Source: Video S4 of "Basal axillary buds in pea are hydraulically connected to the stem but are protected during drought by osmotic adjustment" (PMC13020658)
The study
The authors use fixed cameras (optical dendrometers) to follow the size of the axillary bud at node 2 and the adjacent stem in garden pea (Pisum sativum cv. Torsdag), in well-watered plants and in plants left without water from day 20 to day 50 after sowing. Profile area serves as a proxy for turgor as well as showing growth.

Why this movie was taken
It is replicate W5, one of five well-watered plants (watered every 2 days) filmed for comparison with the droughted plants. Single backlit view, no fluorescent markers: stem and node-2 bud in profile, with a fixed black paper strip as reference to correct for thermal expansion of the camera parts. Stipules at node 2 were cut off on day 14 to expose the bud. Images were recorded every 5 min; light period 08:30–20:30, 24°C day, 12°C night. Top left number, 17 to 53, appears to be plant age in days (unit not printed); top right is the replicate. No scale bar.

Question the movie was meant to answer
How do the dimensions of the bud and the adjacent stem change, daily and over weeks, in a well-watered plant?

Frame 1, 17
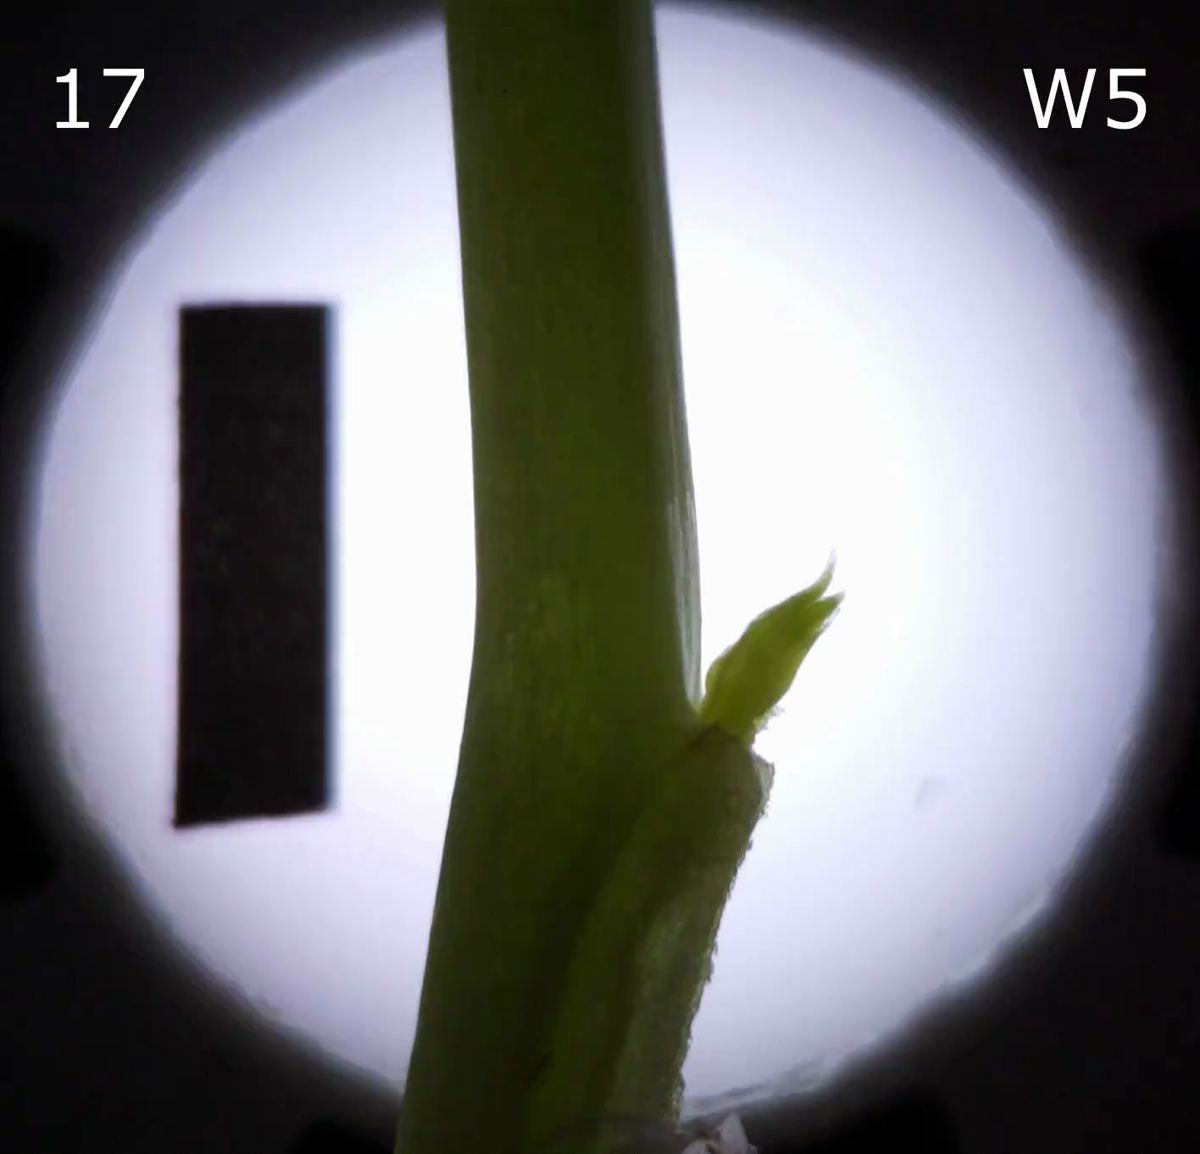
The pea is holding a small, formed bud in the axil of node 2, beside a main stem that carries water up in the xylem and sugars in the phloem to the growing tip. The bud is a miniature shoot: its meristem and youngest leaves are hidden inside overlapping outer leaf organs, whose two pointed tips stay close together. Below it, the ragged edge is the cut left when the node's stipules were removed on day 14.

In pea generally, such basal buds are restrained by the shoot above, through auxin flowing down the stem, strigolactones, and competition for sugars, while cytokinin and sugar supply favour release. Bud and stem size also follows water. Daytime transpiration lowers xylem water potential and draws water from living cells, and they refill at night. Reversible swelling and shrinking should therefore be superimposed on irreversible growth, and this watered plant shows what that looks like without drought.

At day 17 the stem is smooth-sided and upright and the bud is plump and unwrinkled, consistent with well-hydrated tissue. The bud is much narrower than the stem, with no elongated internode or expanded leaf visible, so it is probably dormant or growing very slowly; one frame cannot distinguish these.

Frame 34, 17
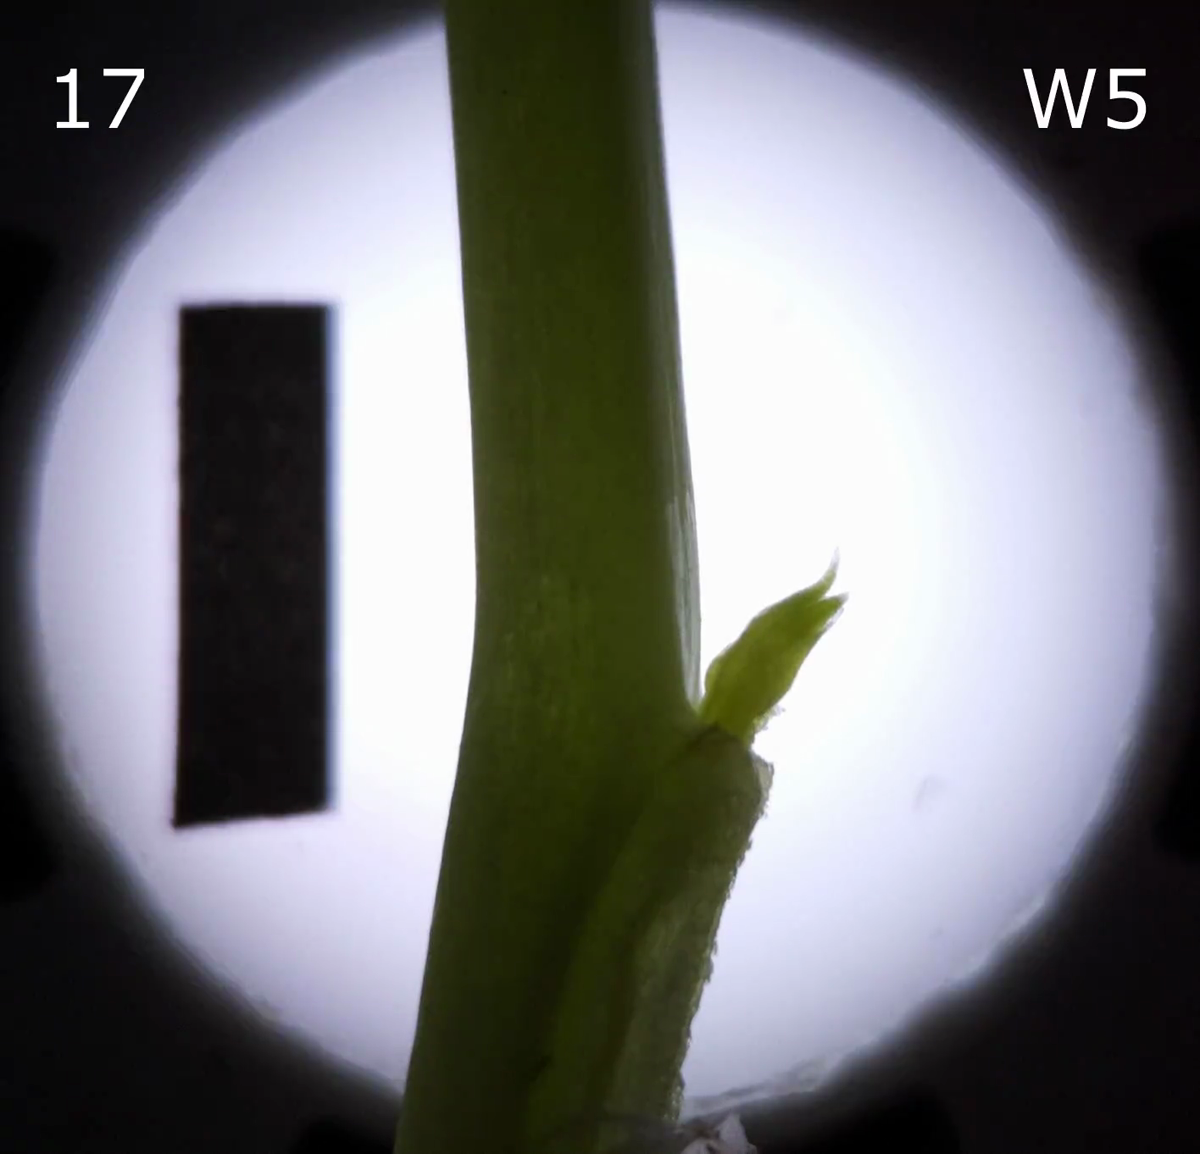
The bud is already enlarging slightly while the stem holds its size through these first night hours of day 17. Its pointed tips end about 1% of the bud's length further from the base, its middle is 2–3% broader, and its profile is about 5% larger. The base and the reference strip stay put. Slow cell expansion or water uptake during the dark hours, when pea tissues generally refill, could each produce this. Broadening argues against a mere outward tilt.

The bud's outer organs stay folded together and no internode emerges, so there is no sign of outgrowth, though such a short interval cannot establish dormancy. The stem keeps its smooth, straight flanks and its width changes by well under 1%, which suggests that water supply is keeping pace with transpiration. In a well-watered plant, daily turgor changes in a stem are probably only a small fraction of its width, so measured profile areas are needed to separate them from growth.

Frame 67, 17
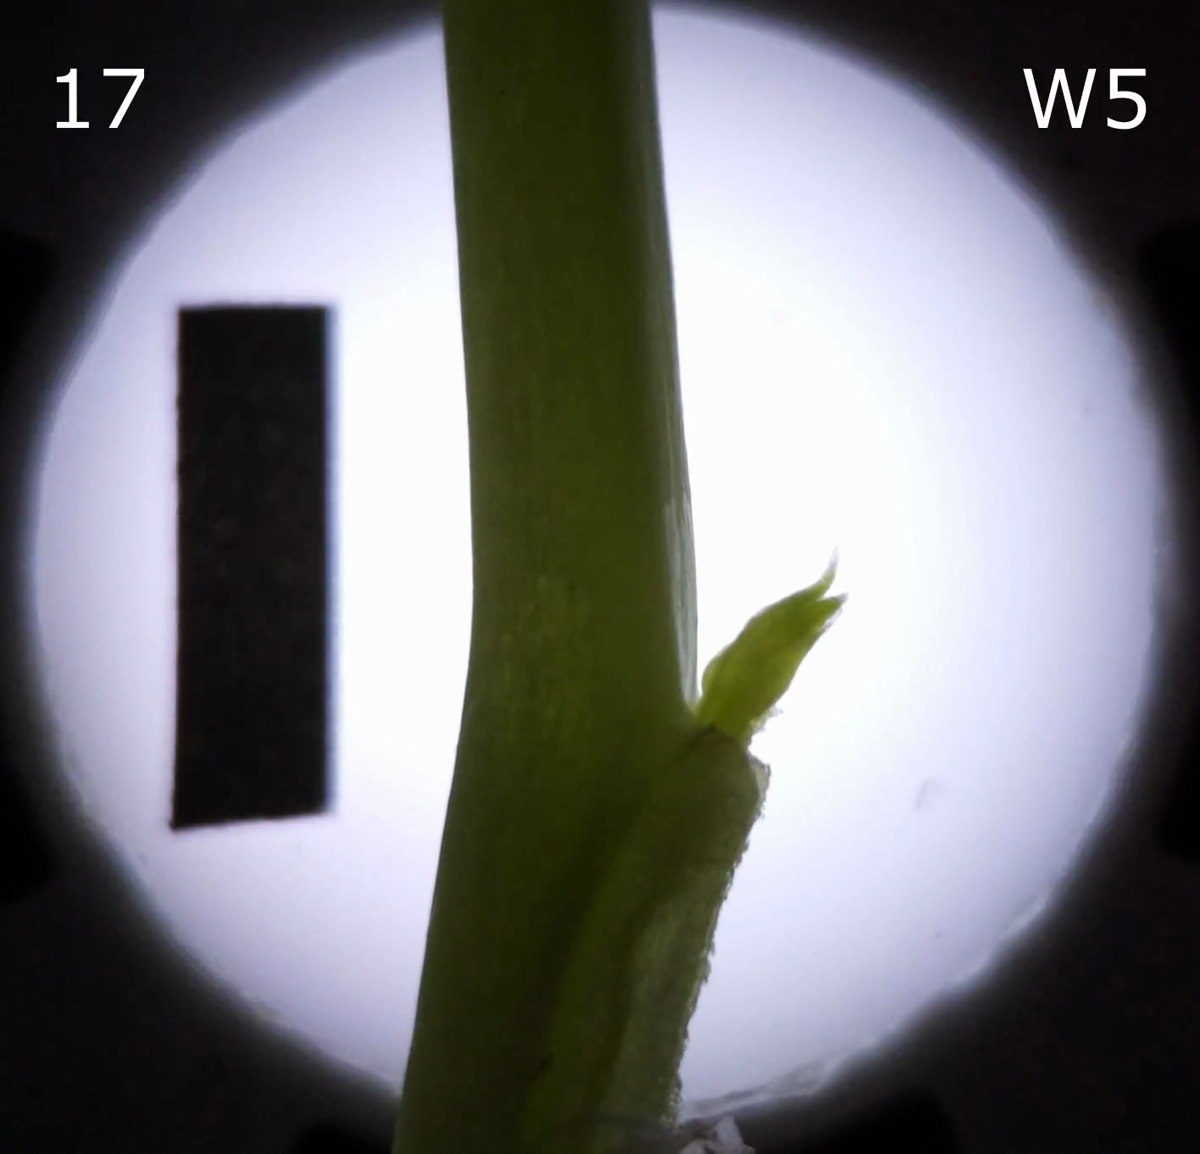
The stem keeps its water balance over this interval while the bud goes on expanding very slowly. Both flanks of the stem drift together by a percent or two of its width, away from the bud side and more than the reference strip moves. Its width shows no clear change, so this is a small lean or sway rather than swelling or shrinkage.

The bud's base travels with the stem, but its pointed tips stay almost where they were, so the bud now reaches about 1% of its length further from the node. This is the second small change in that direction, which makes slow growth a little more likely. Turgor-driven stretching of cell walls in the outer leaf organs would probably produce it, although a slight outward tilt would look similar. The organs remain folded and no internode appears, so the bud has not visibly begun outgrowth.

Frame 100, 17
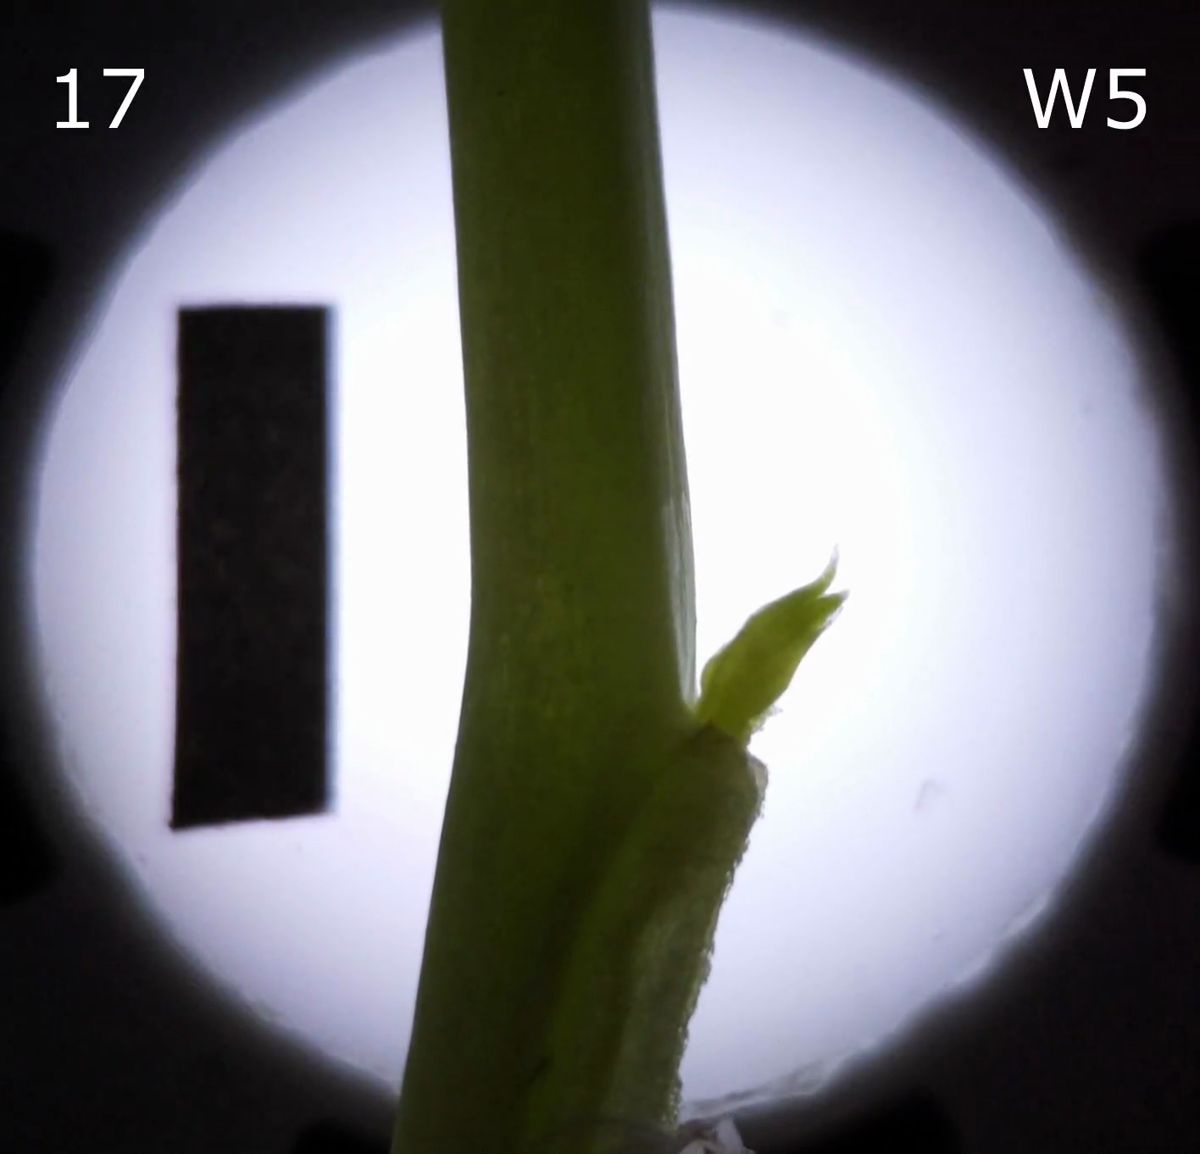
The bud probably continues to extend very slowly while the stem stays in water balance. Both bud tips move up and outward along the bud's own axis, by about 1–2% of its length, and keep that position, while the bud's base and the stem edge at the node hardly move. This is the third small step in the same direction. An outward tilt would carry the tips out and down, so this direction favours lengthening, although the change is still close to the limit of reading by eye.

Turgor stretching yielding cell walls in the outer leaf organs would probably produce such slow lengthening, but reversible water uptake could add to it, and only a full day–night cycle can separate them. The organs remain folded with no internode showing, so slight expansion does not yet mean release from inhibition. The stem's width shows no clear change, giving no sign of a water deficit.

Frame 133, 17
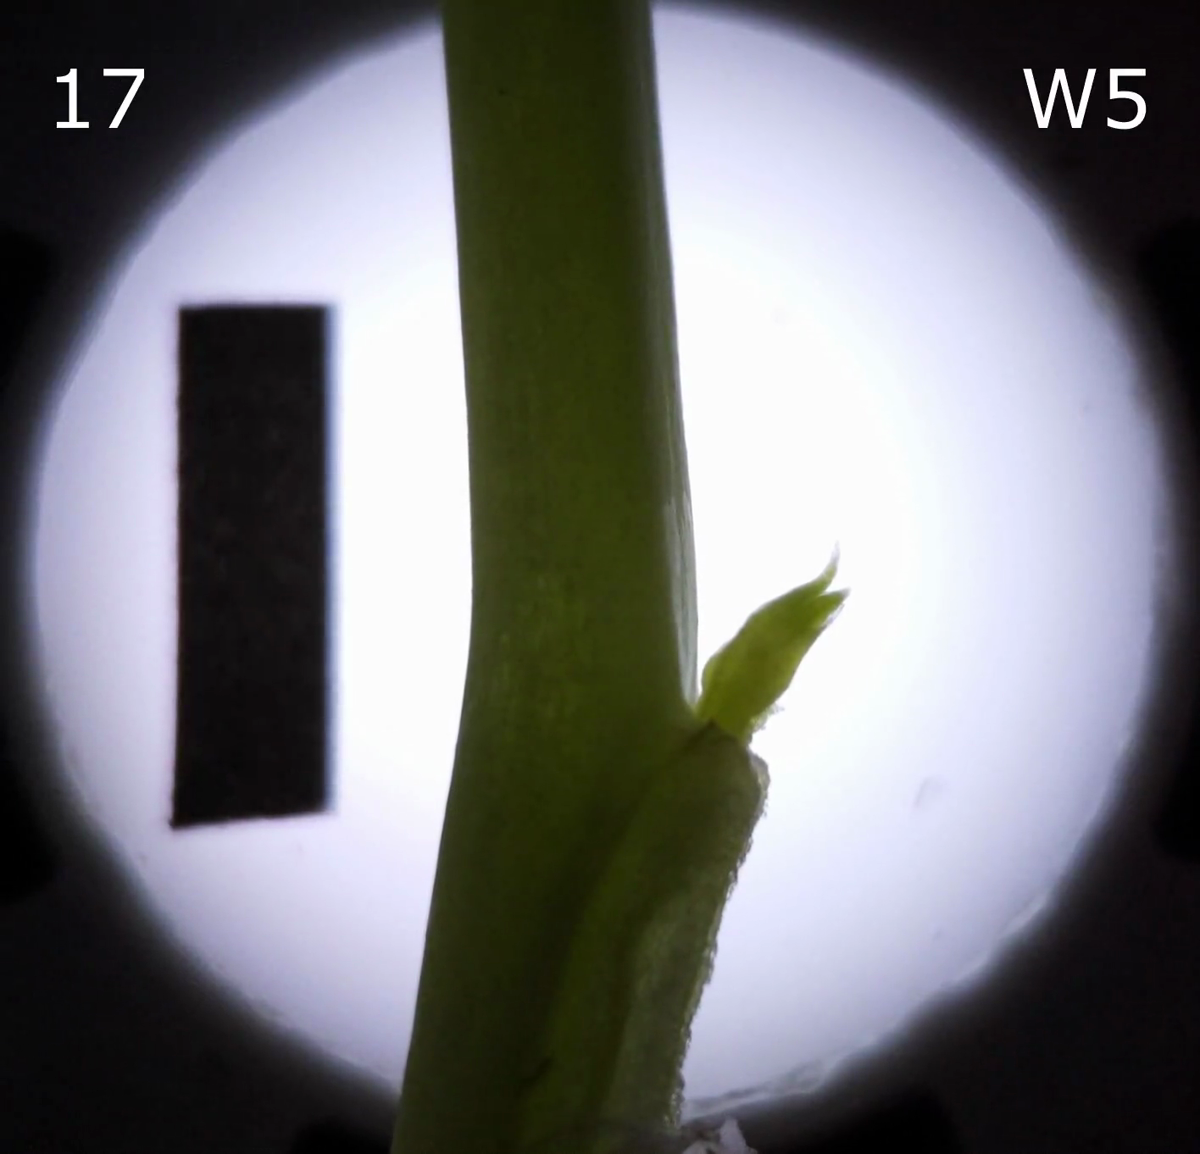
The bud's lengthening slows but has not stopped, while the stem holds its size. Measured from the bud's base, the two tips end between about 0.3% and 0.7% of its length further out and its profile is about 1% larger, roughly half the gain of the interval before. Stem and reference strip share a shift of well under 1% of the stem's width, which is movement of the view and not of the tissue. The stem's flanks keep their spacing, which suggests that xylem supply still balances transpiration.

Over day 17 the bud has gained about 4% in length and roughly a tenth in profile area, continuing from night through the light period into the evening. A purely daily turgor swing would be expected to shrink it in the light, so slow wall-yielding growth is the better reading, although a gradual refilling after earlier water loss would look alike. The bud's outer organs remain folded with no internode showing, which fits continued restraint by the shoot above, though the frames do not show the cause.

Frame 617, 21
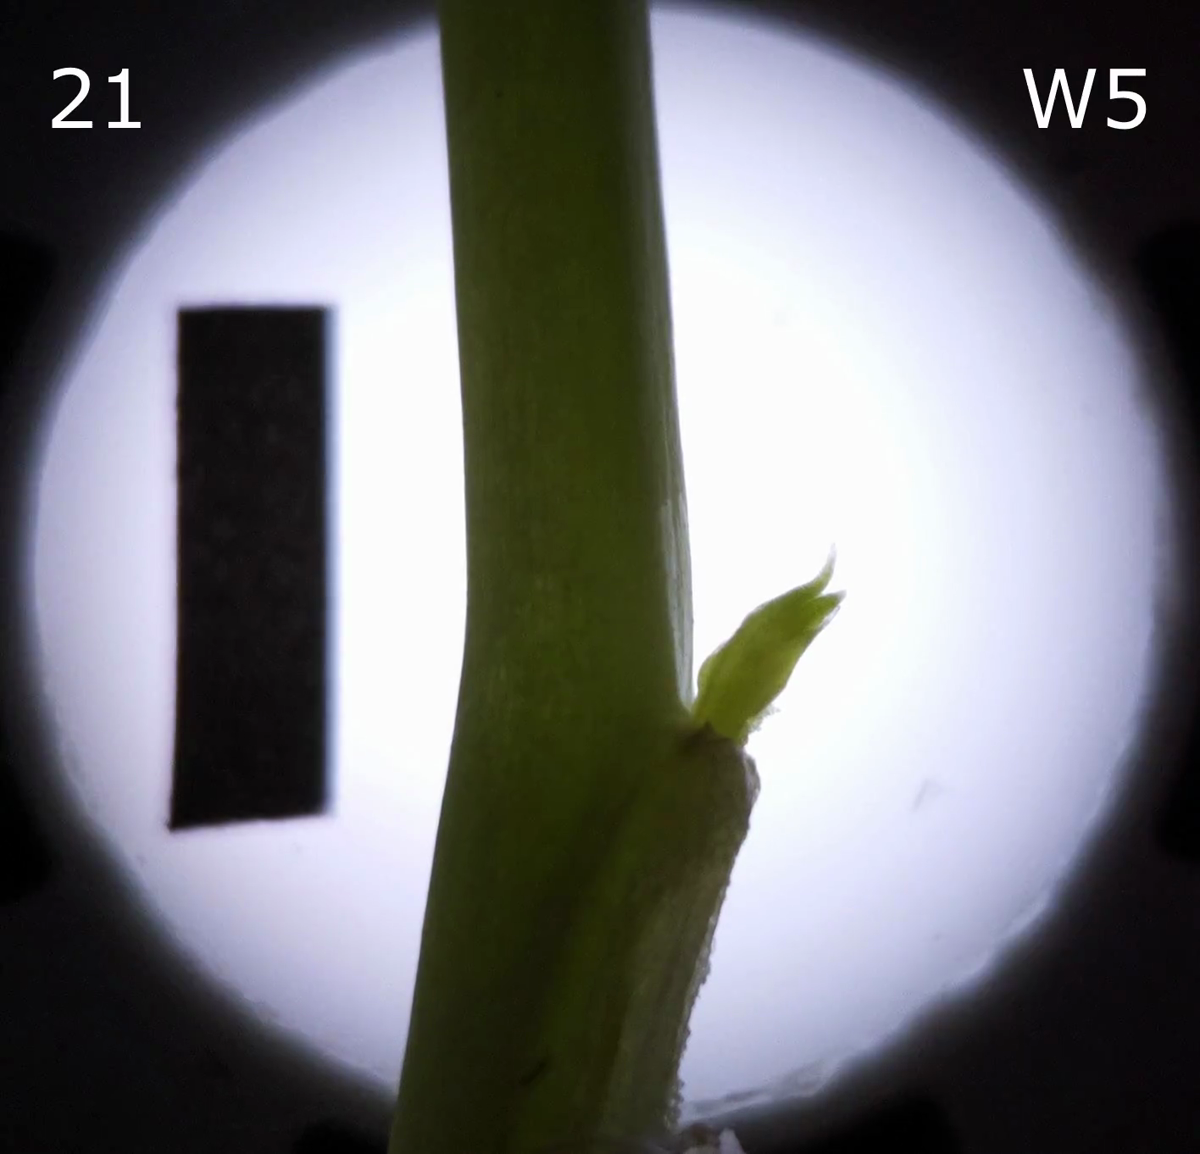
The bud has stopped enlarging and stayed dormant, or nearly so, for most of four days, while the stem kept its water balance. Bud and stem are displaced together by roughly 2% of the stem's width relative to the reference strip, a slight lean. The distance from bud base to tips is within 1% of its value late on day 17, and the spacing of the stem's flanks is unchanged. The bud has therefore kept the roughly 4% it gained on day 17. That persistence through several nights and days makes it a brief spell of real enlargement that ended, more likely than a reversible swelling. Four days is long enough for outgrowth to show, and none has.

No daily swelling or shrinkage is clear by eye in the last cycle, so transpiration and night refilling leave only very small changes.

The cut stipule base below the bud has browned and its outer edge has drawn in by more than the stem moved, probably because cells at the wound lost water and died. The bud beside it remains green and unwrinkled, so this drying looks local rather than a sign of plant-wide water deficit.

